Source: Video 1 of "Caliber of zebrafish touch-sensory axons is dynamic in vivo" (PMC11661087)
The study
The authors examine the shape and caliber (cross-sectional diameter) of peripheral axons of Rohon-Beard (RB) neurons, touch-sensing cells with branched arbors in the skin, in living zebrafish embryos.

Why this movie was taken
It is part of the basic description of how the arbor develops, and helps the authors choose a consistent place to measure axons. Embryos carrying Isl1[ss]:Gal4, UAS:dsRed were injected with UAS:egfp-caax so that a single RB neuron in the tail carries membrane-bound EGFP. The embryo is anaesthetised in tricaine, mounted in agarose and kept at 28°C. One panel, inverted greyscale: dark is signal, presumably EGFP-CAAX. Confocal (ZEISS LSM 800), 5-min intervals; the printed clock gives hours post-fertilization (hpf), 23.63 in the first frame and 28.98 in the last. The objective label changes from 10x to 40x, so magnification changes during the movie. Scale bars 5 µm. In the final frames, green and magenta colouring, arrows and times on the proximal arbor are author annotations, not extra fluorescent markers.

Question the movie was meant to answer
How does the peripheral arbor of one RB neuron take shape, and how do its branch points, especially the most proximal, arise?

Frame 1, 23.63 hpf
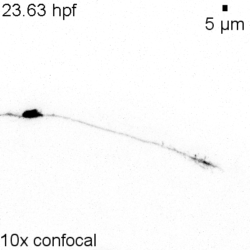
A Rohon-Beard neuron is a touch receptor whose cell body sits in the dorsal spinal cord. From other work, its central axons run along the cord to contact interneurons, while its peripheral axon leaves the cord and branches between the layers of the epidermis, where it detects touch. Branches can arise when a growth cone splits or when a new process sprouts from the shaft behind it. Repulsion between neighbouring arbors then helps them tile the skin. EGFP-CAAX labels the plasma membrane of this one cell, so the movie can show which route produces each branch point, including the most proximal.

At 23.63 hpf the neuron is still extending and has not yet built an arbor. One thin, unbranched axon runs roughly 200 µm from the soma, probably the peripheral axon, and ends in an elongated growth cone bristling with filopodia, which are actin-based probes of the territory ahead. A process leaving the opposite side of the soma is probably a central axon. Most of the long shaft is smooth, but a few short protrusions stand just behind the growth cone. They could be filopodia left as the tip advanced or newly formed sprouts, and one frame cannot tell whether any will become a branch.

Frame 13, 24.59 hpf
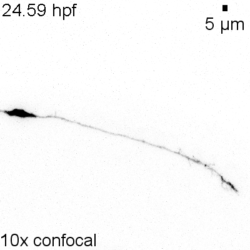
The axon is still lengthening as a single shaft and has not formed a stable branch. Its growth cone has advanced roughly 25–30 µm in about an hour and turned to a steeper course. The steering fits filopodial probing: a slender leading process reached nearly the current tip position by 24.27 hpf, the growth cone splayed widely at 24.43 hpf, then became compact along that route by 24.59 hpf. That splaying has not yet split the tip.

Protrusions keep appearing and retracting along the distal shaft, probably by actin turnover; one or two stay near the same place for several frames, making them candidate side branches. Near the soma, where the shaft was nearly smooth, a short spike is now visible. It shows the proximal membrane can protrude well behind the growth cone, but could still retract.

The soma has become longer and more spindle-shaped as it shifted away from the axon. Tension, remodelling or tissue movement could explain this, so not all the added length need come from tip growth.

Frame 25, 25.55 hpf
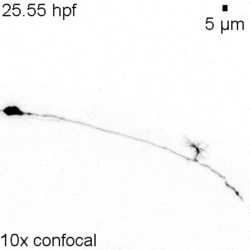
The axon has made its first substantial branch by sprouting from the shaft, not by splitting its tip. Around 24.75 hpf, filopodia clustered on both sides of the distal shaft within the earlier protrusive zone, one of them long and curved. By 25.07 hpf the outgrowth on one side carried its own splayed filopodia, and by 25.39 hpf it had thickened while those opposite had largely withdrawn. The branch now has a growth cone about 60 µm behind the leading tip. Microtubule entry probably helps stabilise such a winner, but only membrane is labelled here.

The leading growth cone advanced at first, then slimmed and slipped back slightly. The branch may compete with it for material, though a local cue could also stall it.

The spike near the soma retracted, so it was not a lasting branch. A faint process has since appeared alongside the proximal shaft; its origin is unresolved, making it only a candidate for the proximal branch. The soma has rounded up again, so its spindle shape was temporary.

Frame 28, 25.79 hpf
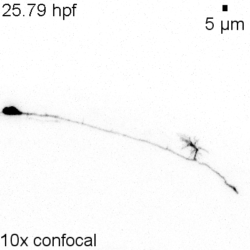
The neuron is consolidating its side branch while the original leading tip stays stalled. The branch now has a distinct stalk, and its growth cone has bent back toward the soma side, its core shifting about 4 µm that way. Filopodia still fan out in several directions but reach farthest along this new course, so the branch is probably choosing a route that diverges from its parent and widens the territory covered.

The leading growth cone has become a compact club, with its end several micrometres behind its earlier position. A thin process disappeared, reached forward again by 25.71 hpf, then was gone, so the tip is still probing without holding ground. That is compatible with competition from the branch, but a local barrier or inhibitory cue remains possible.

The faint process alongside the proximal shaft has persisted and now looks longer, strengthening it as a candidate proximal branch, though its origin remains unresolved. Tiny spikes dot the shaft elsewhere, and none has become a branch.

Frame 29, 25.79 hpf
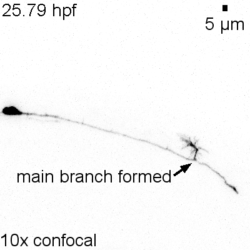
The neuron has not changed, because this is the same 25.79 hpf moment held while the authors mark the side branch as the "main branch". The label adds their judgement that this junction, roughly 180 µm along the axon from the soma, is a landmark of the arbor. The earlier frames showed it arising by sprouting from the shaft behind the leading growth cone, so the main branch point formed interstitially and not by tip splitting.

If the junction holds, the long shaft between soma and branch becomes the common stem through which both daughters must be supplied, probably by microtubule-based transport that this membrane label cannot show. The stem carries only tiny spikes for now. The faint process beside its proximal end is not marked, so whether it belongs to the peripheral arbor is still open, and a branch closer to the soma than this one could yet form.

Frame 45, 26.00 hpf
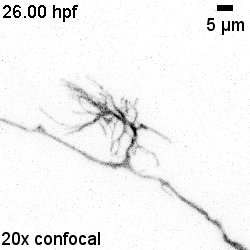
The side branch is holding its junction and course while its growth cone explores widely. Beyond its bend it divides into two tapering arms, both reaching back toward the soma side. If both survive, this branch could make its next branch point by splitting its tip, unlike the main one, but an arm may simply be withdrawn. The higher magnification resolves much more, so the arms and fine filopodia may not be new, and the tip has not clearly advanced in about 12 minutes.

The stalk bears long, curved filopodia, and the thin process pointing away from the soma beyond the bend has persisted, so exploration is not limited to the tip. The stalk joins the shaft through a widened, triangular base, consistent with a consolidating junction. Just past it the parent axon narrows, then thickens distally. More membrane may be going into the branch, though brightness cannot show delivery. The small shaft spike on the soma side persists as a stub. The leading tip and proximal stem are now out of view.

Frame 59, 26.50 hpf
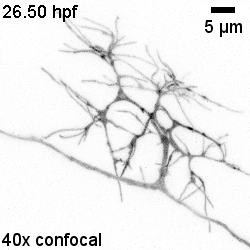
The neuron has turned its single side branch into a small arbor within half an hour, using both routes to branching. The growth cone split: the two soma-directed arms seen at 26.00 hpf survived and separated, each with its own filopodia-bearing tip by 26.16 hpf, at the fork the authors mark as a bifurcation. Meanwhile the thin process at the bend, pointing away from the soma, kept about the same length, while a curved filopodium from the stalk just below it grew from roughly 10 to 17 µm and ramified. By 26.40 hpf the two share a base at the bend, the authors' "first branch". A process between bend and fork developed a splayed tip as their "second branch", dated 26.33 hpf, so these two look interstitial.

By 26.50 hpf the forks have webbed, triangular junctions, and the stalk is about as thick as the stem, while the parent axon beyond is thinner. The branch is probably becoming the favoured path. Some fine processes overlap one another or the parent, with no visible avoidance yet, though they may lie at different depths.

The parent beyond the junction straightened, and a swelling along it moved about 6 µm closer, suggesting tension or retraction. The stub on the soma side has gone.

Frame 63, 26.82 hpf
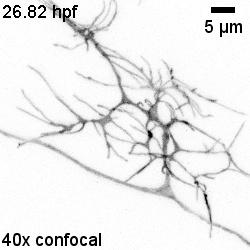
The neuron is now sorting its new arbor by extending the two arms of the tip split while withdrawing some of the side processes. Both soma-directed growth cones advanced by roughly 6–8 µm in 19 minutes. One left a smooth, slender shaft behind it; the other turned from a splayed cluster into a directed process, leaving webbed membrane and filopodia at its former position. This growth strengthens the case that the bifurcation will last.

In contrast, the thick process pointing from between bend and fork back toward the parent axon shortened from about 26.66 hpf and ended as a compact, intense swelling, probably membrane gathered during retraction. A filopodium that had crossed the parent also withdrew, and curled remnants suggest other probes are collapsing. Self-repulsion could favour this outward bias, but filopodia from the side away from the soma still cross the stalk, possibly at another depth.

The outer and away-from-soma branches persist but keep remodelling. The main junction remains broad and webbed, with the thinner distal parent still attached.

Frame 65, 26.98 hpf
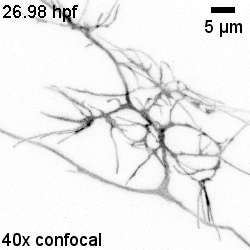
The two arms of the tip split have now diverged in behaviour. One growth cone advanced another 3–4 µm, leaving smooth shaft behind it, while its sister's leading process collapsed into a dense knob at 26.90 hpf, several micrometres back, then reopened as a fan of filopodia by 26.98 hpf. The second arm has paused and is probing again, and has not been lost.

The branch is also consolidating. Between bend and fork its trunk straightened, the fork's web tightened into a narrower Y, and the swelling left by the retracting process shrank and vanished, probably reabsorbed. The second branch persists, but its broad base has thinned, so its future is less certain.

Away from the soma, one stout process became several filopodia that still cross the parent axon, so contact has not made them withdraw, or they lie at another depth. The parent is newly kinked just beyond, perhaps from local pulling. A short new spike on the stem, nearly 20 µm from the main junction on the soma side, is only a tentative sprout.

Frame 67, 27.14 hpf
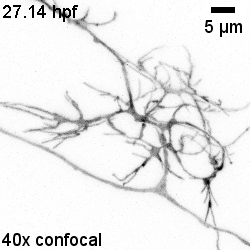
The paused arm of the tip split has resumed growing, so both arms of the bifurcation are active again. By 27.06 hpf its growth cone had sent long filopodia toward the soma side, and by 27.14 hpf broader membrane had filled in roughly 5 µm behind their tips, as expected when a growth cone advances along filopodia that hold. Its sister's growth cone has moved largely out of view, leaving short, curled filopodia on its shaft.

Nearer the main junction, the branch is less settled than I suggested, for the trunk between bend and fork is angled again. A soma-facing process beside the stalk has gained a webbed base and probing filopodia. A narrow link joins this web across the stalk to the first branch, so the process probably comes from that branch and crosses the stalk, though it could still arise from the stalk itself. The slit beside the upper stalk would then be the gap between stalk and first branch.

Away from the soma, membrane has gathered at the curved first branch's tip, whose filopodia still cross the parent. A new thin process also crosses this branch, so avoidance is still not evident.  The stem spike has shrunk to a bump.

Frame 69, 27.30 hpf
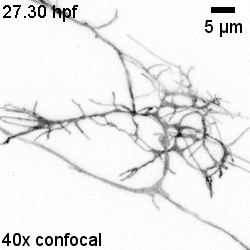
The arm of the tip split that had paused is now the fastest-growing visible part of the arbor. Its growth cone advanced about 8 µm toward the soma in 10 minutes. At 27.22 hpf an open loop of membrane spanned its front, and by 27.30 hpf this had drawn together into a compact core with a straight shaft behind. Short filopodia remain along that shaft, probably residues of its advance that could seed later side branches. One leading process now overlaps the stem.

Away from the soma, the filopodia that crossed the parent axon have withdrawn and the parent's kink has eased. This weakens my remark that contact did not make them retreat. Delayed self-repulsion would fit, but so would ordinary turnover, and the kink may have come from their pulling.

Around the first and second branches, membrane keeps regrouping into webs and crossing strands, with no clear winner. A thin filopodium has sprouted opposite the stalk at the main junction, too new to call a branch.

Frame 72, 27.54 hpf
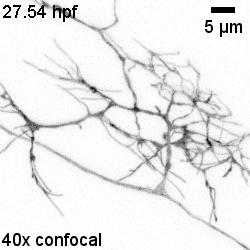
The advancing arm of the tip split has now divided as well, so the arbor gains another probable branch point by splitting. Its growth cone first compacted and nearly stalled, sent out a process by 27.46 hpf, and by 27.54 hpf had resolved into a T with two oppositely directed arms. One arm already reaches about 20 µm from the fork and crosses the stem, so either self-contact has not stopped it or the two lie at different depths.

The shaft behind is branching interstitially at the same time. Among its residual filopodia, one process lengthened, thickened and acquired a swollen core with a fan of filopodia, which supports the idea that such remnants can seed branches. The sister arm's side process has also lengthened, and the shaft is bent at its base, perhaps under tension.

On the side away from the soma, the first branch's thick, curved tip has dispersed into thinner strands, one of which now reaches the parent axon. The sprout opposite the stalk has retracted, so it was only transient.

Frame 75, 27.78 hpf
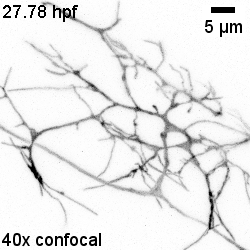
The arbor is converting exploratory strands into fewer, sturdier branches. On the side away from the soma, the strand that had just reached the parent axon thickened from 27.62 hpf. By 27.78 hpf it carries a dense membrane core, with fine processes at and beyond the parent, and a continuous shaft now links it back to the webbed junction. Many thin strands around that shaft have withdrawn, as expected if membrane and cytoskeleton are being concentrated in the survivors.

The interstitial sprout near the T fork is becoming a real branch: its core moved about 5 µm outward and left a firm shaft. The T arm that crossed the stem has gathered a dense growth-cone core beyond it, while its sister's shaft has thinned. The soma-facing side process now also crosses the stem.

With three processes over the cell's own axon, self-contact is not preventing growth, unless they lie at different depths. The main junction persists, and the parent axon beyond it looks thinner.

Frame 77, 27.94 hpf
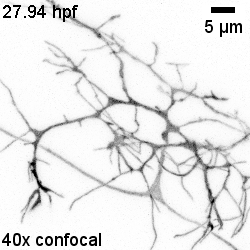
The arbor is still expanding, but different branches are taking turns. The T arm that crossed the stem drew into a compact growth cone by 27.86 hpf, pulling in its long leading processes. By 27.94 hpf its dense core had stretched forward several micrometres, with a new membrane loop in front. Its sister persists as a thin shaft leaving the view.

The interstitial sprout near the T fork has paused: its growth cone held position while the shaft behind thinned. The soma-facing side process lost its dense core and became a webbed fork. One arm extended about 5 µm farther across the stem; the other passed over the main junction and beyond it. Nearby strands merged into a membrane fan while the one touching the stem withdrew.

The first branch has stalled near the parent axon, though its fine processes still cross it. Contact might slow a growth cone without stopping finer probes. Different responses to the same axon suggest that self-contact alone does not decide a process's fate.

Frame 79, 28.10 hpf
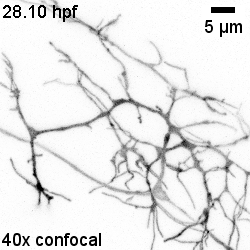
The neuron is shifting growth among its branches again. At the T fork, the arm that crossed the stem has stalled: its membrane loop collapsed into a dense core that gained almost no ground, though it still sends out long lateral probes. Its sister, a bare thin shaft at 27.94 hpf, has thickened and carries a filopodia-rich core, so a thin shaft need not be a failing one. Shared membrane or cytoskeletal supply could explain this alternation, but so could local cues.

The soma-facing process has reversed its preference. The arm that reached across the stem has withdrawn, while the arm passing over the main junction thickened and branched just beyond it. The membrane fan nearby, which also has a strand to the shaft at the interstitial sprout's base, broke into short, kinked strands that look like retraction remnants.

The first branch is no longer stalled: one process beyond the parent axon became stout and lengthened slightly, so contact delayed it at most. The interstitial sprout near the T fork lost its fan and dense core without advancing.

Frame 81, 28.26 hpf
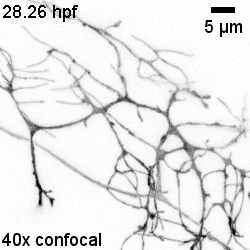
The neuron is trading scattered probes for advancing tips. The first branch's dense growth-cone core moved about 4–5 µm, from just short of the parent axon to just past it, so the parent did not block it. Nearby thin strands gathered into another dense core, while the outer branch shortened into a knobbed end. The soma-facing process also advanced several micrometres beyond the main junction. The kinked strands next to it gave way to fewer, smoother ones, one still touching the stem, and a second process now runs from the base of the interstitial sprout to meet it.

At the T fork, the arm across the stem withdrew its long lateral probes and stretched its core forward a few micrometres, ending in two stubby prongs, so its stall was brief. Its sister extended a comb of filopodia toward the interstitial sprout, which has resumed probing with a thin leading process. One filopodium appeared to reach the sprout's fan at 28.18 hpf, but gaps separate most opposing tips now. Self-repulsion could explain this, as could ordinary filopodial turnover.

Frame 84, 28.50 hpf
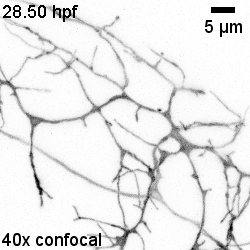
The neuron is pruning probes around its branches while the soma-facing process becomes a clear leader. By 28.34 hpf the parallel strands of that process beyond the main junction had resolved into a single shaft, and its dense growth-cone core then advanced about 3–4 µm, sending a forked process roughly 10 µm toward the soma. The first branch is also smoother, its looping side strands withdrawn and its core largely out of view past the parent axon.

At the T fork, the arm across the stem held its tip position while its core thinned into finer prongs, so its advance was brief. The fork itself shifted nearly 2 µm away from the stem, perhaps pulled by the sister arm. Most of the sister's comb has retracted, yet one filopodium now appears continuous with the interstitial sprout's strands, which weakens self-repulsion as the reason for the earlier gaps.

The strand crossing from the first branch has broadened into a wedge that meets the leading shaft, where the process from the sprout's base also joins. Either could be its parent, because contact and overlap at different depths cannot be told apart. Away from the soma, another strand between the first and second branches has thickened and carries small membrane loops near its base.

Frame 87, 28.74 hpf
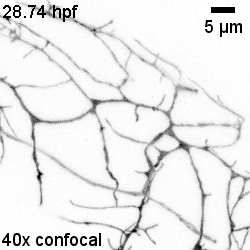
The neuron is simplifying its arbor and is probably losing its original leading axon. That axon ran out of view at 28.50 hpf, but from 28.66 hpf its end lies about 17–18 µm past the main junction, with a swollen stretch behind the tip. At 25.79 hpf it reached about 54 µm past the junction, so retraction is likely, although a tip leaving the focal plane could look similar. If it goes, the main branch point would become a bend. The junction has also shifted about 3 µm toward the soma, as expected if distal pull is failing.

Away from the soma, a strand between the first and second branches has become one straight shaft from 28.58 hpf. Its base sat on the first branch's web at 27.86 hpf and is now on the trunk, so a twig of one branch may be becoming a separate branch.

The process from the sprout's base lost its links to the leading shaft: they reduced to one strand by 28.66 hpf, and only a stub remains. The leading shaft stays joined to the wedge, so the first branch is its likely parent.

At the T fork, the stem-crossing arm gained no ground as its core shrank. The interstitial sprout shed its side fan and advanced several micrometres, while the sister's filopodium meets its shaft.

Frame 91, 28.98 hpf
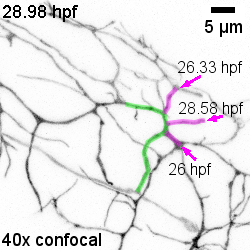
The neuron is losing its original leading axon, while side branches from the stalk become the proximal arbor. The axon's tip drew back about 3 µm and swelled into a bulb, strengthening the case for retraction, though the axon is still attached. If it goes, the main junction becomes a bend, and the most proximal branch point in view becomes the first branch, about 15 µm along the stalk.

The authors' tracing dates the three side branches to 26, 28.58 and 26.33 hpf in order from the main junction, so the youngest lies between two older ones. None formed at the tip fork, which supports interstitial origin. The youngest may have begun as a twig of the first branch whose base slid onto the trunk, so its date could mark when it became separate. It has lost nearly half its length since 28.74 hpf, so it may not last.

The process that crossed the stem pulled back to a knob at its edge, and the sister arm's link to the sprout broke; delayed self-repulsion fits, as does ordinary turnover. The leading shaft now runs clear of the upper stalk, from the first branch past the main junction, which supports assigning it to that branch.

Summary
A Rohon-Beard neuron builds its touch-sensing arbor by overproducing membrane probes, probably driven by actin, then stabilising a few and withdrawing the rest. At 23.63 hpf the neuron had a single unbranched axon of about 200 µm with a filopodia-rich growth cone. From about 24.75 hpf filopodia gathered on the shaft behind that growth cone, and by 25.55 hpf one had become a substantial side branch. The leading tip then stalled while the branch turned back toward the soma. By 26.16 hpf the branch's growth cone had split, and interstitial side branches were forming between this fork and the main junction. From 26.82 to 28.5 hpf growth alternated among branches; one arm split again at 27.54 hpf, while many thin strands merged or withdrew. By 28.98 hpf fewer, smoother shafts remained. The original axon, which had reached about 54 µm past the main junction at 25.79 hpf, ended in a bulb only about 15 µm past it, so it has very probably retracted. Microtubules and transport probably help decide which branches survive, since in these neurons loss of the kinesin light chain KLC4 lets branches form but makes them retract more often (PMC9596160). This membrane label cannot show them.

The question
The movie answers it partly. The main branch point clearly arose by sprouting from the shaft, about 60 µm behind the tip (24.75–25.55 hpf). In other Rohon-Beard axons the first branching event is generally a growth-cone bifurcation (PMC3121664), so this neuron took the less usual route. The arbor beyond it grew by both routes: the side branch split at its tip (26.00–26.50 hpf, again at 27.54 hpf), and other processes sprouted along its shaft. The three traced proximal branches, dated 26, 26.33 and 28.58 hpf, lie short of the first fork, which supports interstitial origin. The third may have begun as a twig of the first branch whose base later shifted onto the trunk. Loss of the original axon would make the first branch the most proximal branch point in view, so the proximal landmark depends on pruning as well as on sprouting. Exact bases are hard to follow through crossing strands (27.14 and 28.10 hpf). This is one neuron, its proximal stem left view at 26.00 hpf, and the movie ends before the arbor is stable.

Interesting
1. The main junction moved nearly 5 µm toward the soma between 28.50 and 28.98 hpf, while the side-branch bases moved about 2 µm and the stalk bent. The retracting axon's end came into view in the same half hour. Losing pull from that axon could shift the tension balance. I am fairly sure of the shift, less of the cause. Laser-cutting the distal axon and tracking the junction against labelled skin cells would test it.

2. The neuron's processes repeatedly crossed its own axon; some later withdrew and others advanced. In wild-type Rohon-Beard axons the most common response to self-contact is retraction, with an example completed within 30 minutes (PMC9596160). The crossings that lasted may therefore be at different depths, and the weak signal of the stem beneath the darker processes fits that. The overlap is clear, but contact is not. High-resolution z-stacks with labelled epidermal layers would separate these options.

3. Branch position did not follow branch age: the branch dated 28.58 hpf lies between two older ones. A strand stood there from about 27.8 hpf with its base on the first branch's web; by 28.58 hpf that base was on the trunk, a shift of nearly 3 µm relative to the web. A branch point may thus move after it forms, and the date may mark separation instead of sprouting. Turnover of look-alike strands is the main alternative. Faster z-stacks with actin and microtubule markers could test it.

